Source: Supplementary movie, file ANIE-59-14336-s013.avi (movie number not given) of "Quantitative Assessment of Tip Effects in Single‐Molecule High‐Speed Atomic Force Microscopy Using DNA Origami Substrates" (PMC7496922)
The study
The authors use a cell-free assay to test whether the rapidly scanned AFM tip affects protein-ligand binding. Triangular DNA origami on mica carry biotin on short single-stranded T4 spacers: one biotin in the centre of each of the three trapezoids (monodentate sites) and a biotin pair at one corner of each (bidentate sites), six sites in all. They are incubated with excess streptavidin for at least 1 h, then imaged continuously.

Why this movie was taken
It belongs to a series varying line rate and set point ratio. The frame spacing (about 25.6 s for 512 lines) implies a line rate of 20 Hz; the set point ratio (0.7, 0.8 or 0.9) is not known. Free amplitude 3.3 nm. Single panel, about 1 × 1 µm; colour presumably shows height, brighter being higher. Bound streptavidin appears as spots on the triangles. 24 frames, clock 25 to 614 s; scale bar 200 nm.

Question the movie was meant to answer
What is the streptavidin occupancy of the single- and paired-biotin sites over about 10 min of continuous scanning at this setting?

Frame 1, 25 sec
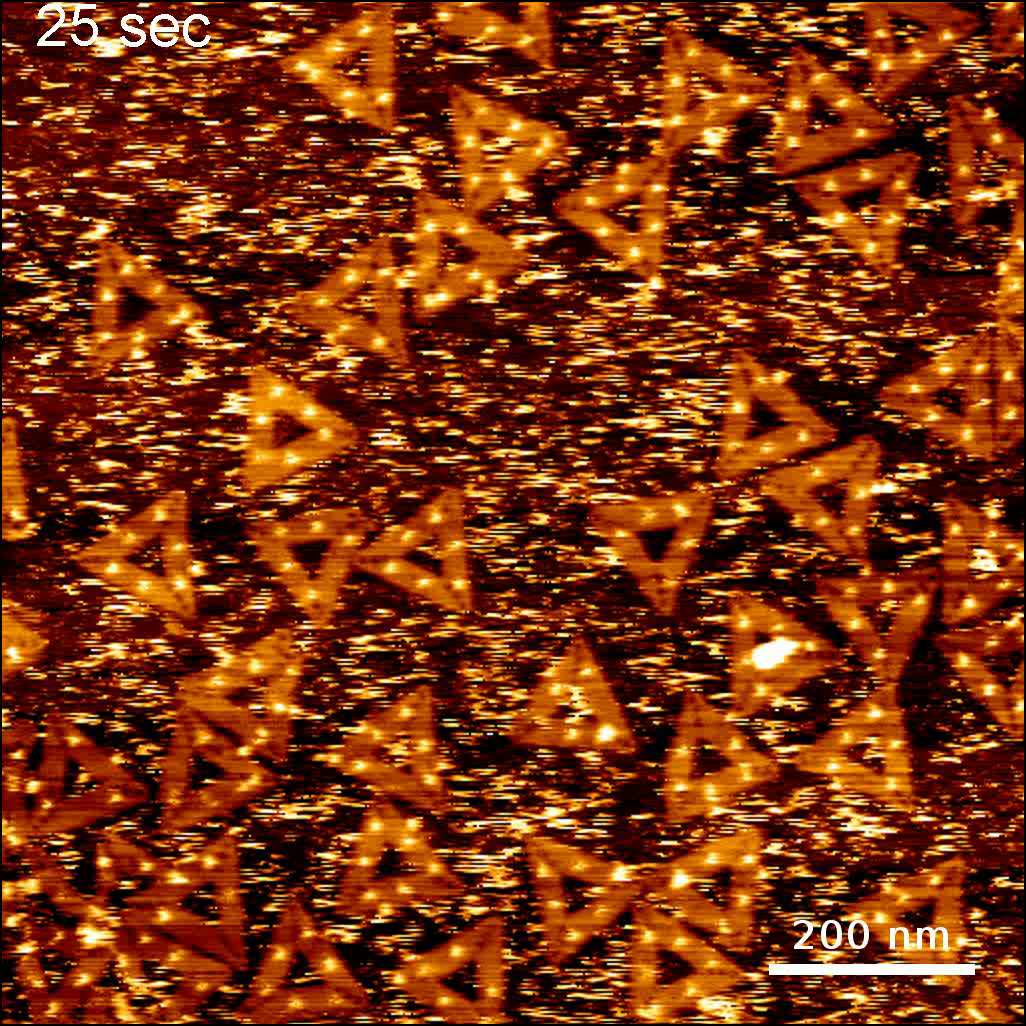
Each DNA origami triangle is a flat, mica-bound scaffold that holds biotin at six known places: single biotins in the middle of the three trapezoids and a closely spaced pair at one corner of each, all on short, flexible T4 tethers. Streptavidin is a tetramer with four biotin pockets. It can hold a single biotin through one pocket or, at a paired site, engage two at once, so that if one bond breaks the other can keep the protein in place until it rebinds. Biotin-streptavidin bonds, in other work, last hours to days, so appreciable loss over ten minutes would point to force from the tip rather than spontaneous dissociation.

After incubation, the sites are largely occupied: many isolated triangles carry about five or six discrete raised spots, spaced around the frame as designed, though some positions look empty. Those gaps could be missing biotin strands, unbound sites or proteins already displaced during this first scan. The bare mica between triangles is crowded with short streaks along the scan lines, probably excess streptavidin, weakly adsorbed and moving faster than the tip can trace it. This leaves a pool that could refill vacated sites. One triangle bears a much larger mass, probably an aggregate, which hides its sites.

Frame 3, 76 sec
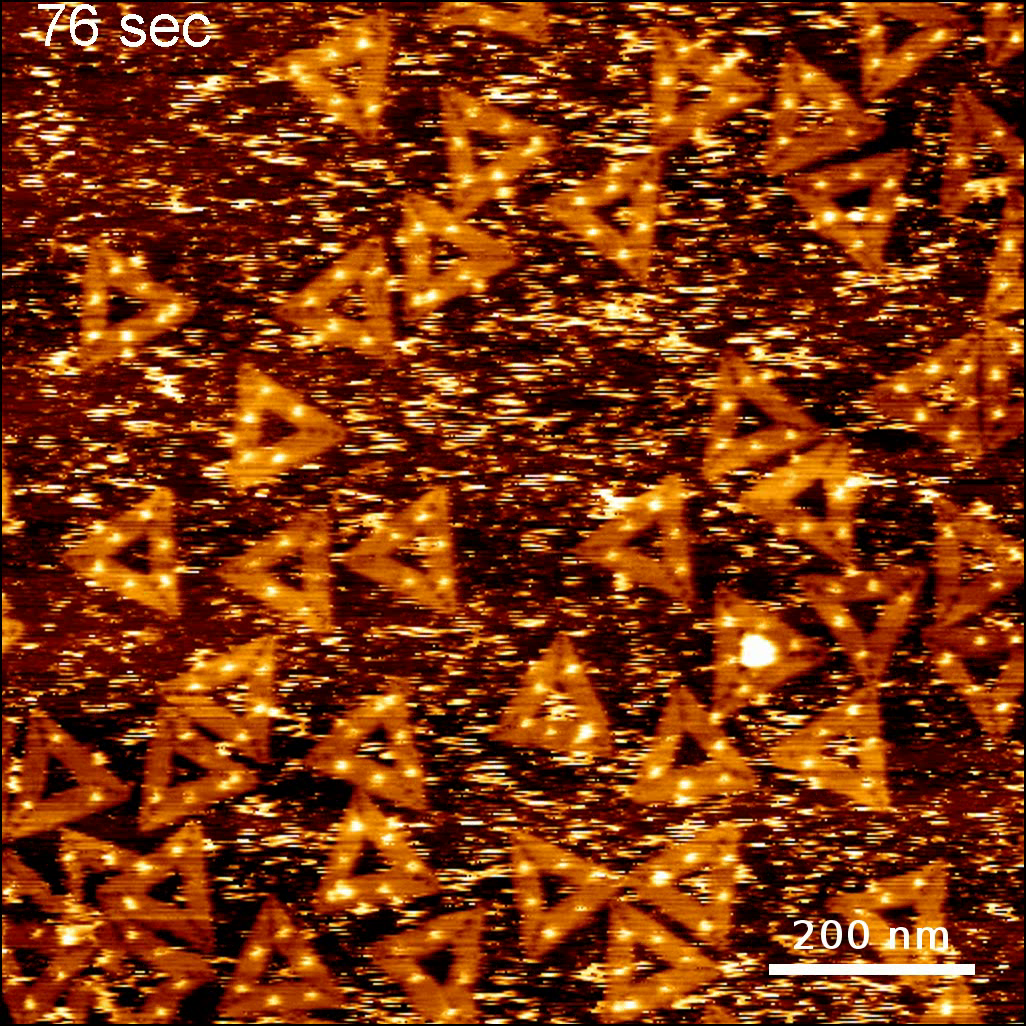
Most streptavidin stays bound while some of its scaffolds turn. At least five triangles rotated by about 10-30° (the smallest turns that fit), against neighbours that kept their orientation and shared only a common drift. The largest turns, about 25-30°, were made by the middle triangle of the left-hand row, mostly by 51 s, and by the triangle right of centre, mostly after it. The aggregate's upper neighbour, the triangle below it and one at the bottom edge turned only about 10°. The turned triangles still carry several discrete spots.

This suggests that the DNA-mica contacts, probably cation bridges between two negatively charged surfaces, yield more easily than the biotin-streptavidin bond. Tip drag could supply the torque, although thermal motion of loosely held origami would look similar.

Occupancy shows no clear net fall: many triangles still display about five or six spots at the designed positions. Individual spots vary in height between scans, as expected for protein on flexible T4 tethers. Mobile material still streaks the mica, so any lost streptavidin could be replaced between frames, and steady occupancy does not prove that each molecule stayed. The large mass also remains on its triangle.

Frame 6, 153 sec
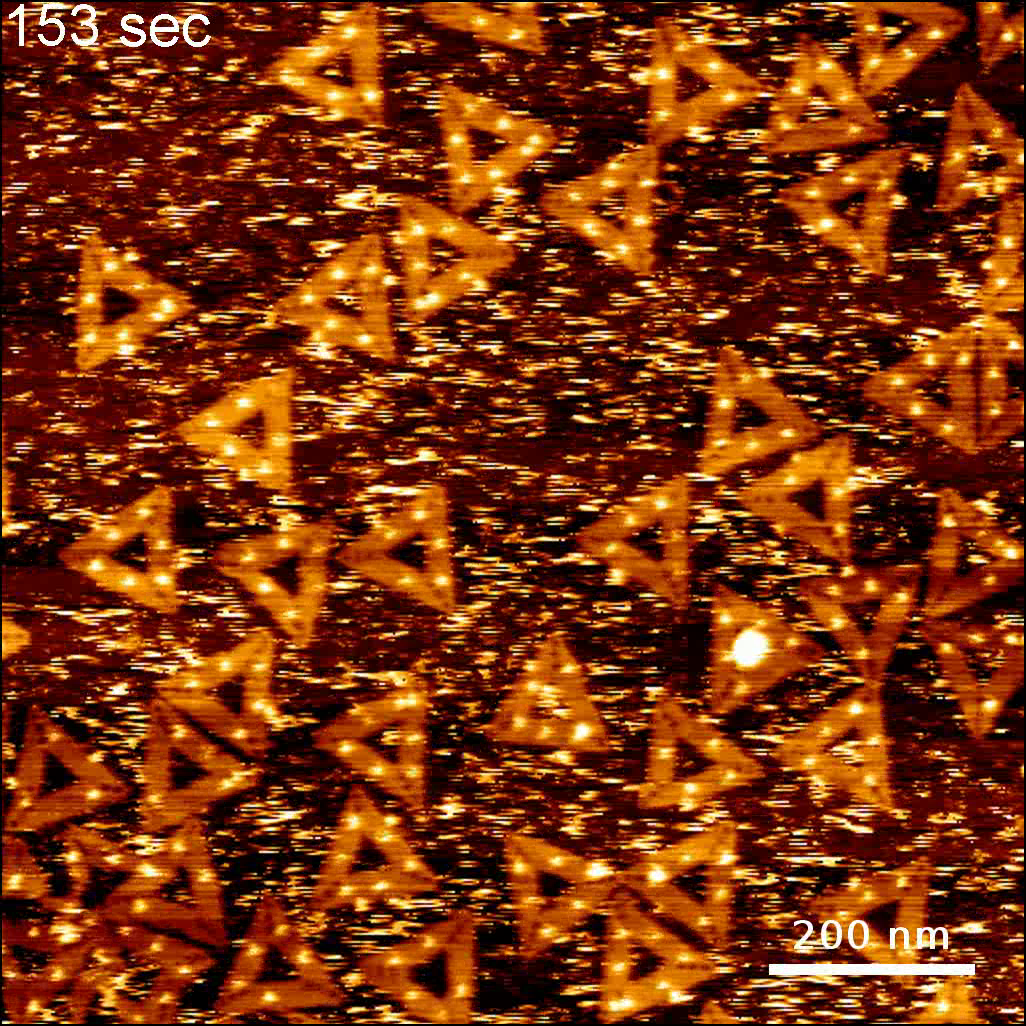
A few streptavidins now leave the origami while weakly held DNA scaffolds keep shifting on the mica. On the aggregate's upper neighbour, a spot in the middle of one trapezoid, probably a single-biotin site, is gone by 102 s. One on the inner of the two lower-left triangles is gone by 128 s, and neither returns by 153 s. A similar spot on the large triangle near the right edge also disappears by 102 s, and a faint corner spot on a bottom-edge triangle goes blank. None of these four scaffolds turned as its spot vanished, so the proteins left on their own. Spontaneous unbinding from a single bond or a push by the tip could each explain it.

The clearest scaffold motion is an isolated triangle left of centre. It held its orientation through 128 s, then by 153 s had turned by about 60° (the smallest turn that fits) and moved roughly 25 nm. It still shows about five spots, so the simplest reading is a brief loss of most mica contacts followed by re-adhesion, with its biotin bonds intact, though replacement by another triangle cannot be excluded.

Most spots elsewhere persist, so the overall loss is small, and the mobile pool could still refill vacated sites.

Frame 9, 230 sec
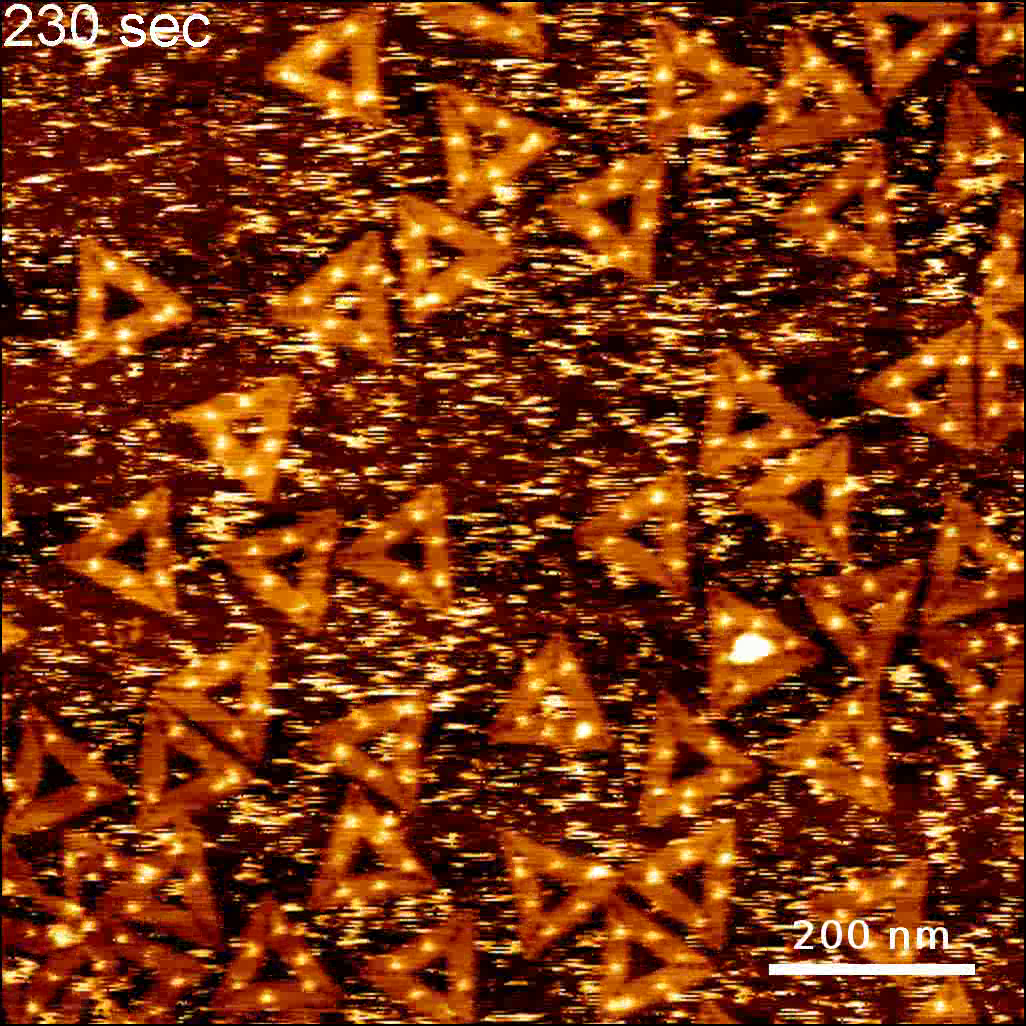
Streptavidin can still bind during scanning: a corner site, probably a biotin pair, on a bottom-edge triangle had been blank from 102 to 179 s, shows a full-height spot at 204 s and keeps it at 230 s. The scaffold did not move, so a protein from the mobile pool, which still streaks the mica, has probably filled the vacancy. The sites vacated earlier on the aggregate's upper neighbour, a lower-left triangle and the large triangle near the right edge stay empty, so refilling is not always fast.

The loosely held scaffolds have not fully re-anchored, and some rock rather than turn steadily. The isolated triangle that turned by about 60° earlier kept its new orientation through 179 s, turned roughly another 17° by 204 s, then swung about 7° back by 230 s. Its lower neighbour swung about 8° the opposite way by 204 s and also swung back, while the triangle beside it barely turned. Such reversals fit thermal wobbling about a few remaining contacts, although repeated nudges from the tip could also produce them.

Streptavidin rides along: the isolated triangle still shows about five spots.

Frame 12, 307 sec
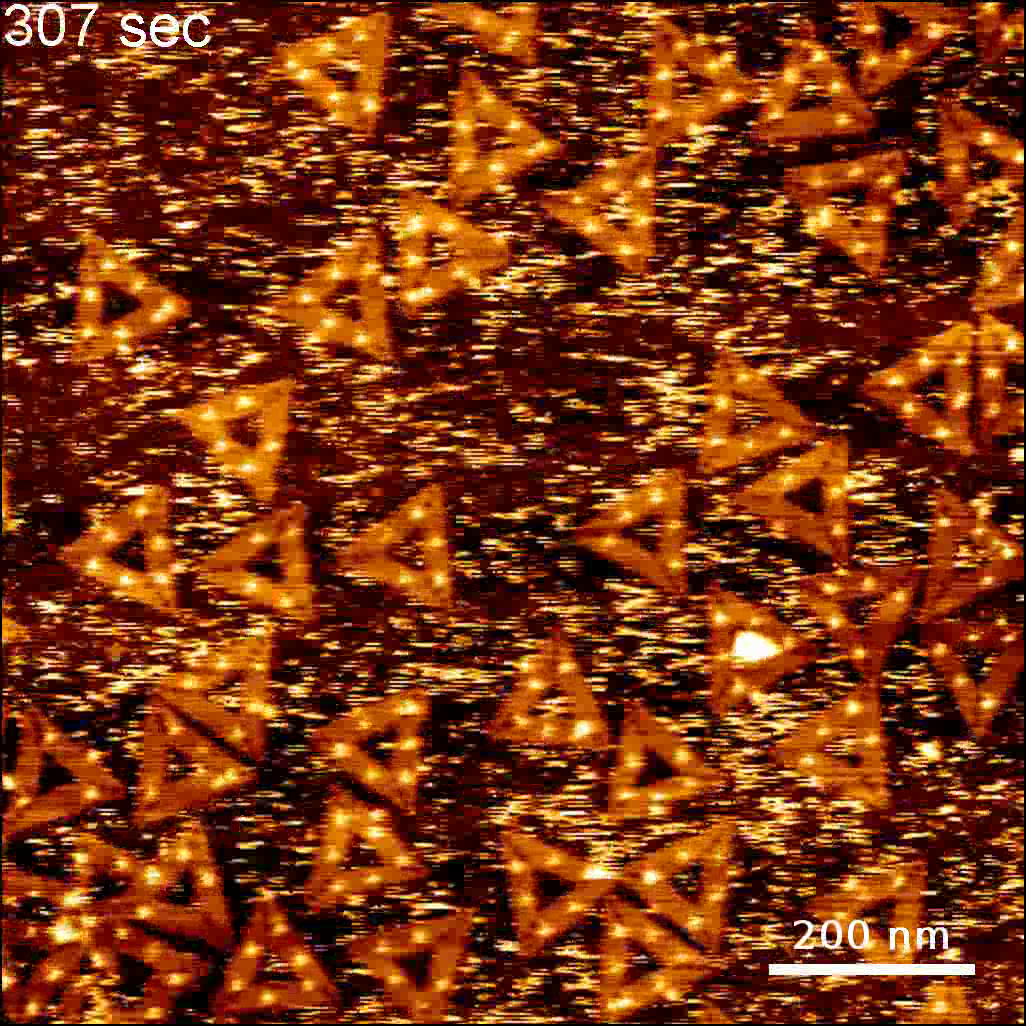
The DNA scaffolds now slide as well as turn, while streptavidin largely stays bound. One triangle below the aggregate-bearing one moved about 30 nm sideways in two steps, by 256 s and again by 307 s, with little net rotation, while its neighbours stayed nearly in place. Contacts with mica can therefore yield in small steps. Near the upper right, the lower of the close pair turned by about 15° by 256 s, held through 281 s, then turned a little further the same way. A triangle at the bottom edge held through 281 s and turned by about 15-20° by 307 s (the smallest turn that fits). The previously turned isolated triangle held still, but its lower neighbour turned about 15° and shifted some 20 nm, mostly in the last scan. That displacement goes beyond rocking about fixed contacts. Tip drag could favour sideways motion, but diffusion on weak cation bridges would also fit.

The sliding and turning triangles still show several discrete spots. The large triangle near the right edge regains a spot by 256 s at a mid-trapezoid site that had been blank since 102 s, probably a single biotin refilled from the mobile pool. This shows sustained occupancy, but also that individual proteins come and go.

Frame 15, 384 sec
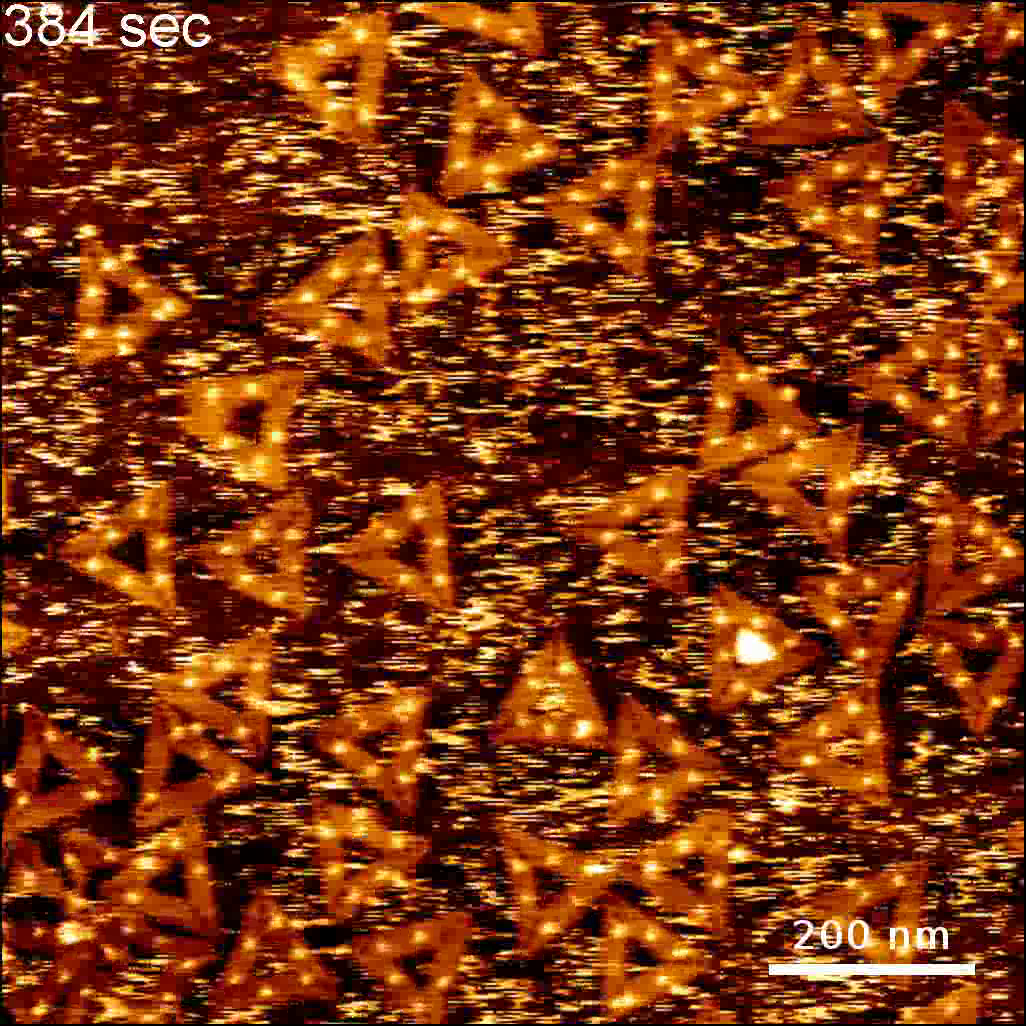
Several weakly held DNA scaffolds are rocking rather than moving steadily, which strengthens the idea that some mica contacts persist while others break and re-form. A triangle left of the lower centre is the clearest case: it turned by about 20° by 332 s, swung back by 358 s, then turned by about 25-30° in the first direction again by 384 s. The triangle beside and above the aggregate-bearing one turned by roughly 10° through 358 s, then swung back by 384 s. The isolated triangle above the left-hand row turned about 15° one way by 332 s, then reversed past its starting orientation. Reversals fit thermal motion about remaining cation bridges, though repeated tip nudges could also produce them. The lower triangle of the upper-right pair turned by only about 10°, mostly in the last scan.

Streptavidin is retained through these motions. The right-hand triangle of that row barely moved and shows about five spots at matching positions in every scan, as expected for stable binding. Neither site type is consistently losing protein, though the persistent mobile pool could still mask exchange.

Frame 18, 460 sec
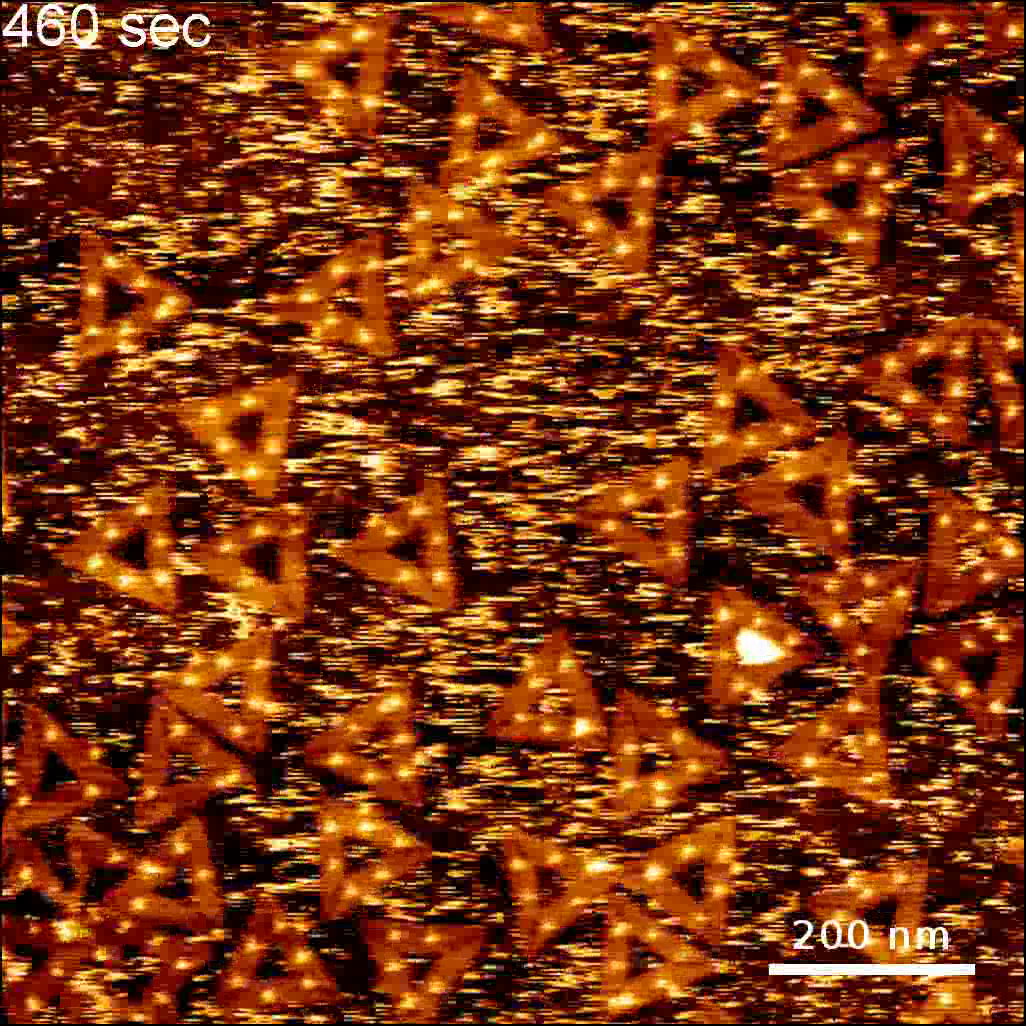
The DNA scaffolds remain partly mobile, and crowding may help set their orientation. The upper triangle of the upper-right pair turned about 15-20° by 435 s, then held, its lower edge lying nearly parallel to its neighbour's facing edge, as the pair had lain at the start. Steric and electrostatic repulsion between the two origami could favour that alignment, although weak mica adhesion or a tip push alone might leave it there. A triangle at the bottom edge also turned, by roughly 15-20° (the smallest turn that fits), after 409 s and kept its new orientation. The isolated triangle above the left-hand row swung about 20° by 435 s and much of the way back by 460 s, again fitting rocking about contacts that break and re-form.

Streptavidin mostly stays on these moving scaffolds, and the right-hand triangle of the row keeps about five spots. The middle triangle of the row, however, loses a spot near one corner between 384 and 435 s, and it stays missing at 460 s. By its position this is a paired-biotin site, so two-point attachment may not have saved that protein, if it held both biotins. Mobile material obscures the opening of one upper-central triangle, probably weakly adsorbed streptavidin, so refilling elsewhere remains possible.

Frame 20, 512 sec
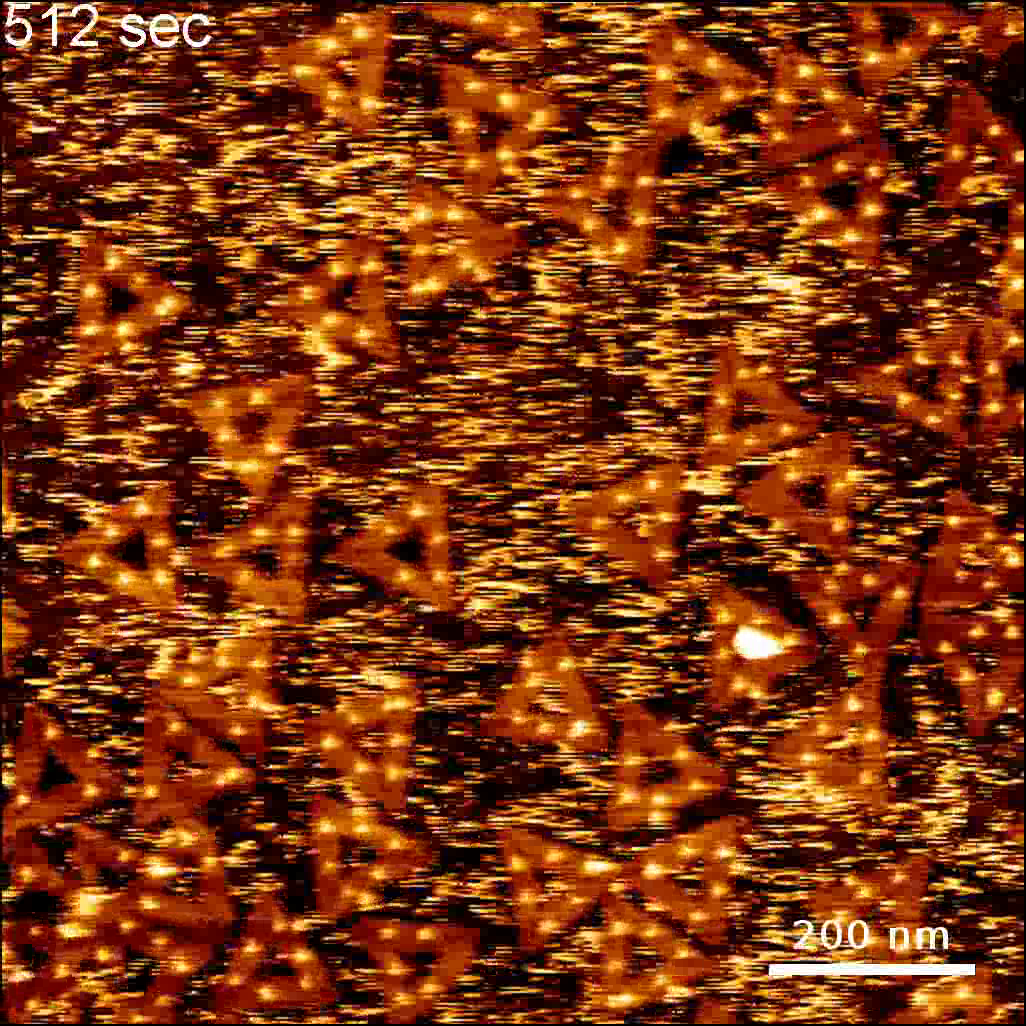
The DNA scaffolds keep breaking and remaking their hold on mica, with bursts of turning separated by pauses. The isolated triangle above the left-hand row turned by about 10° by 486 s and then held, while the triangle left of the lower centre turned by roughly 20-25° by 486 s and also stayed put. An upper-central triangle instead kept its orientation until 486 s and then turned by about 25-30° (the smallest turn that fits). At the right edge, the lower of two closely packed triangles also appears to have moved in the last scan. Because these jumps are unsynchronised, local adhesion probably sets when each scaffold yields, whether thermal motion or the tip supplies the push.

The turned triangles still carry several streptavidin spots, and the right-hand triangle of the row keeps its pattern, so neither site type shows clear net loss. The opening of a triangle right of centre is now filled in, probably by mobile streptavidin, again leaving exchange possible.

